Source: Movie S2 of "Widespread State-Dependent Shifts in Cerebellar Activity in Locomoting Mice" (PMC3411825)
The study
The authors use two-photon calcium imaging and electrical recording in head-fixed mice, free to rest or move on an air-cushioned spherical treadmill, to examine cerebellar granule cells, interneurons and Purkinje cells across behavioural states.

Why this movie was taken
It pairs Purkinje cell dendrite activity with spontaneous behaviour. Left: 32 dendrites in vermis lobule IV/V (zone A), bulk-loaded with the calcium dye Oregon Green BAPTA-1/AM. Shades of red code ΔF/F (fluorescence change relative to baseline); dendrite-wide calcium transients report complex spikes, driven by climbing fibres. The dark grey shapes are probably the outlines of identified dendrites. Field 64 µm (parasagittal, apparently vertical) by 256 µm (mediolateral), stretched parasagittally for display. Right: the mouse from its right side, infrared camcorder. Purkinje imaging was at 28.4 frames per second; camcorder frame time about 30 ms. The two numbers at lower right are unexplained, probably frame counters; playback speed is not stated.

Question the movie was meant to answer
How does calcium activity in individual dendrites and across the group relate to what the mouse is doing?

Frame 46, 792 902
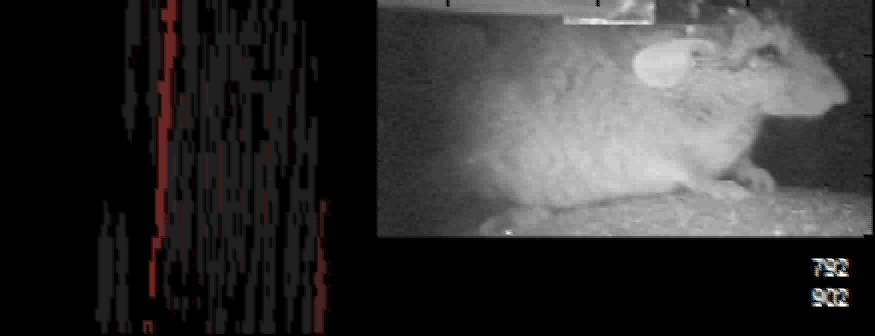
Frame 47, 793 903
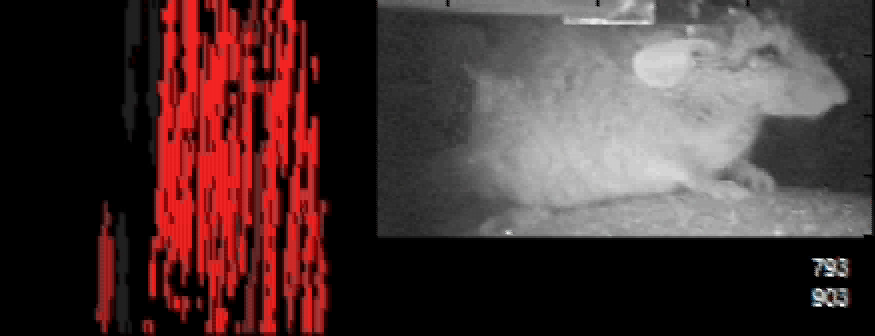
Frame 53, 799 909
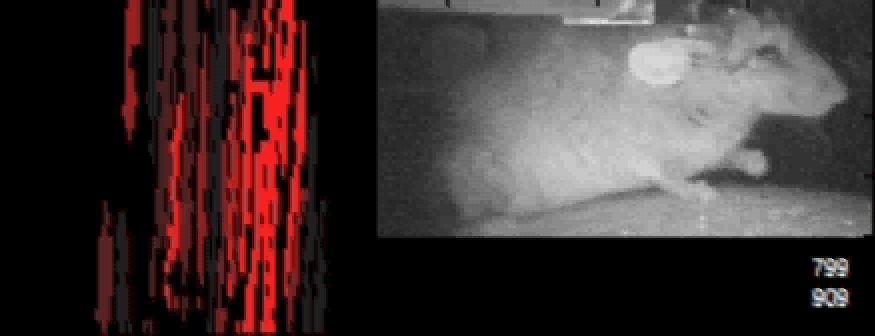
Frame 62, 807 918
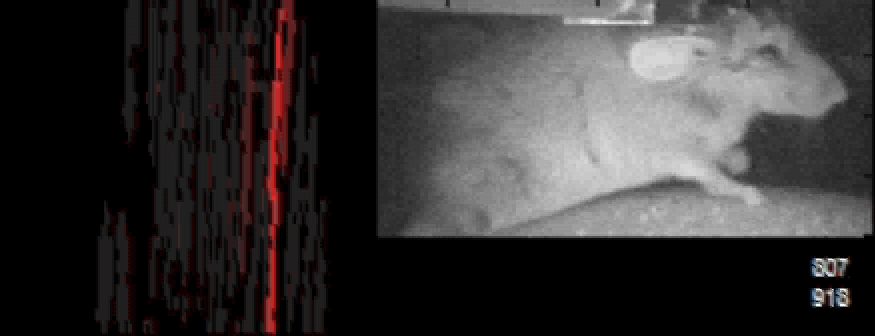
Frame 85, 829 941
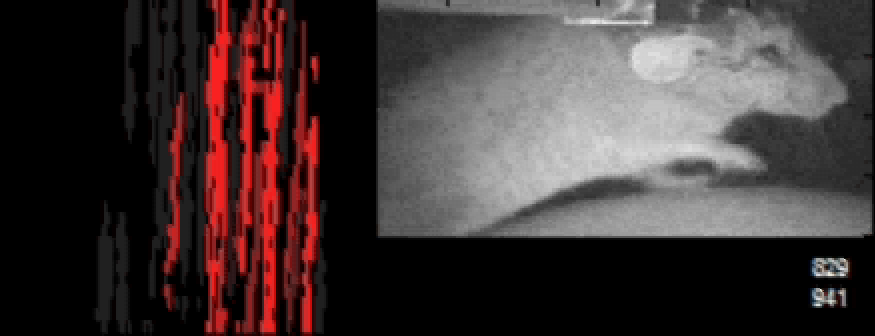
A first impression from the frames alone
The sharpest volleys may track hindquarter or trunk shifts rather than paw movement. Seen: the near-complete volley at frame 47 and the clustered volley at 313 each rise in about one imaging frame. In both, the forepaws are still but the rump or flank contour differs from the preceding frame. Known: vermal zone A projects to the fastigial nucleus and is linked to axial and postural control. Inference: trunk or hindlimb adjustment, or its sensory consequence, may be the relevant event, so describing frame 47 as preceding movement may reflect watching the forepaws. The contour changes are blocky, so compression is a live alternative.

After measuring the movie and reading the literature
Rump dent at the biggest volley: likely airpuff
In the one video frame when nearly all the imaged Purkinje cells fired together, the fur on the mouse's rump was briefly dented and the paws clearly moved a frame later, which looks more like a puff of air (a stimulus this study used on the trunk) than a shift of the hindquarters, although no stimulus record is available and the movie is labelled spontaneous.

What cannot be shown comes first: there is no stimulus log, uncompressed video or EMG, so the cause of either volley is untested. What follows is seen in one clip.

The first reader proposed that the two sharpest Purkinje-cell volleys follow hindquarter or trunk shifts, not paw movement. The sudden rump change is real at one of the two.

At frame 47 dendrite activity jumps from 3% to 81% of dendrite area. In the same frame the fur over the dorsal rump is pushed in and ridged, with local flow of 4 px against 0.2 px in trunk and head. The rump edge is back within about three frames. Ear and forepaws clearly move at 48 and the ball from 49. A local, reversible dent of about 100 ms followed by a startle-like movement is not how a weight shift looks. The Methods describe 100 ms airpuffs to trunk or flank that sometimes evoke startle or running, with complex-spike latency 53 +/- 20 ms, and Fig 7 shows such volleys at rest. I infer an airpuff, at about 60%. Against it: the legend says spontaneous, dent and volley share a frame, the volley is larger than the paper's average stimulus response, Fig 4 could not be matched, a faint forepaw change is already present, and the encoder left 76% of camcorder blocks unchanged. Five other volley onsets show no dent.

At frame 313 the abrupt contour change is a keyframe refresh. A real hunching of the rump runs from about 307 to 316, so it does not start with the volley.

Over the run, rump motion and volleys go together loosely. Eleven of 14 volleys have a rump-motion peak within two frames, and volley-triggered rump motion gives p=0.025, while forepaw and ball show nothing. But that p fails correction for six regions, lag correlations are borderline, and 16 of 24 rump peaks lack strong activity. Hindlimb swings at 203-205, 233-235 and 299-301 are as plain as those with volleys. The reader's refutation test, equal shifts without volleys, is largely met. One clip cannot separate hindlimb swing, trunk posture and running state.

The source paper already says this region represents trunk and limbs and that trunk airpuffs and running onset drive co-activation. Later photometry in the same lobule links climbing-fibre signals to rearing and body elongation. What remains is a caution: the movie's most striking 'preceding movement' volley may be a stimulus response. The stimulus log would settle it.

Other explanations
1. Self-generated rump or trunk shift drives or accompanies both volleys (first reader's view); about 22% for frame 47. For: 11 of 14 running volleys have a rump peak within 2 frames, and the paper says the lobule represents trunk and limbs. Against: the frame-47 dent is local and reversible; at 313 the drift began 5-6 frames earlier and 314 has no rump peak; 16 of 24 rump peaks lack activity of 0.34.
2. Pure compression artefact. About 8% for frame 47: not a keyframe, coherent shape that fades through 48. For the one-frame change at 313 it is the main cause (about 90%); the slow drift is real.
3. Another cue such as a clap, with a twitch that ruffles fur; about 10%. Against: ear and neck move a frame after the dent, although starved encoding could hide earlier motion.
4. Brain motion making dendrites look active; under 5% but not tested, since no raw fluorescence is available. Head and ear motion becomes visible only at 48.

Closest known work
Nearest: PMC3411825 (source, opened): same movie; already reports trunk-airpuff-evoked and onset-locked co-activation. It does not separate rump or trunk from paws.
PMC9220032 (opened): climbing-fibre photometry in lobule IV/V of freely moving mice; signals follow rearing (42/45) and tiptoe standing or body elongation (53/61), not locomotion (3/77). Same: whole-body postural movement rather than stepping. Differs: bulk signal, free movement, onset scored from forelimb or head.
PMC6518203 (opened): tail shock or sound gives synchronous calcium responses across vermal folia V and VI after about 12-18 ms. Same: rear-body or startle stimulus giving vermal synchrony. Differs: anaesthetised, wide field.
PMC6136788 (opened): stepping-phase coding in mouse cerebellum; complex spikes excluded.
PMC5902160 (opened): hindlimb stride modulation; complex spikes not examined separately.
Left as new: only the unconfirmed rump-rather-than-forepaw coincidence in this clip, and the caution that frame 47 may be a stimulus response.

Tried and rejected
First dendrite trace was cropped at x=280 (true field 96-329); redone in a check, so activity values in checks are superseded. With the cropped trace the rump test gave p=0.09 and trunk 0.03. Matching the dendrite map to Fig 4 failed. Strict step-locking rejected: clear hindlimb swings lack volleys. Automatic onset detection in S3 found nothing although onsets are plain in the plot, so it is not used as a negative. Ball and forepaw motion as volley correlates: no signal, but forepaws move almost continuously, so that test is weak. The 11-of-14 count was made after seeing the lists and has no shift test.

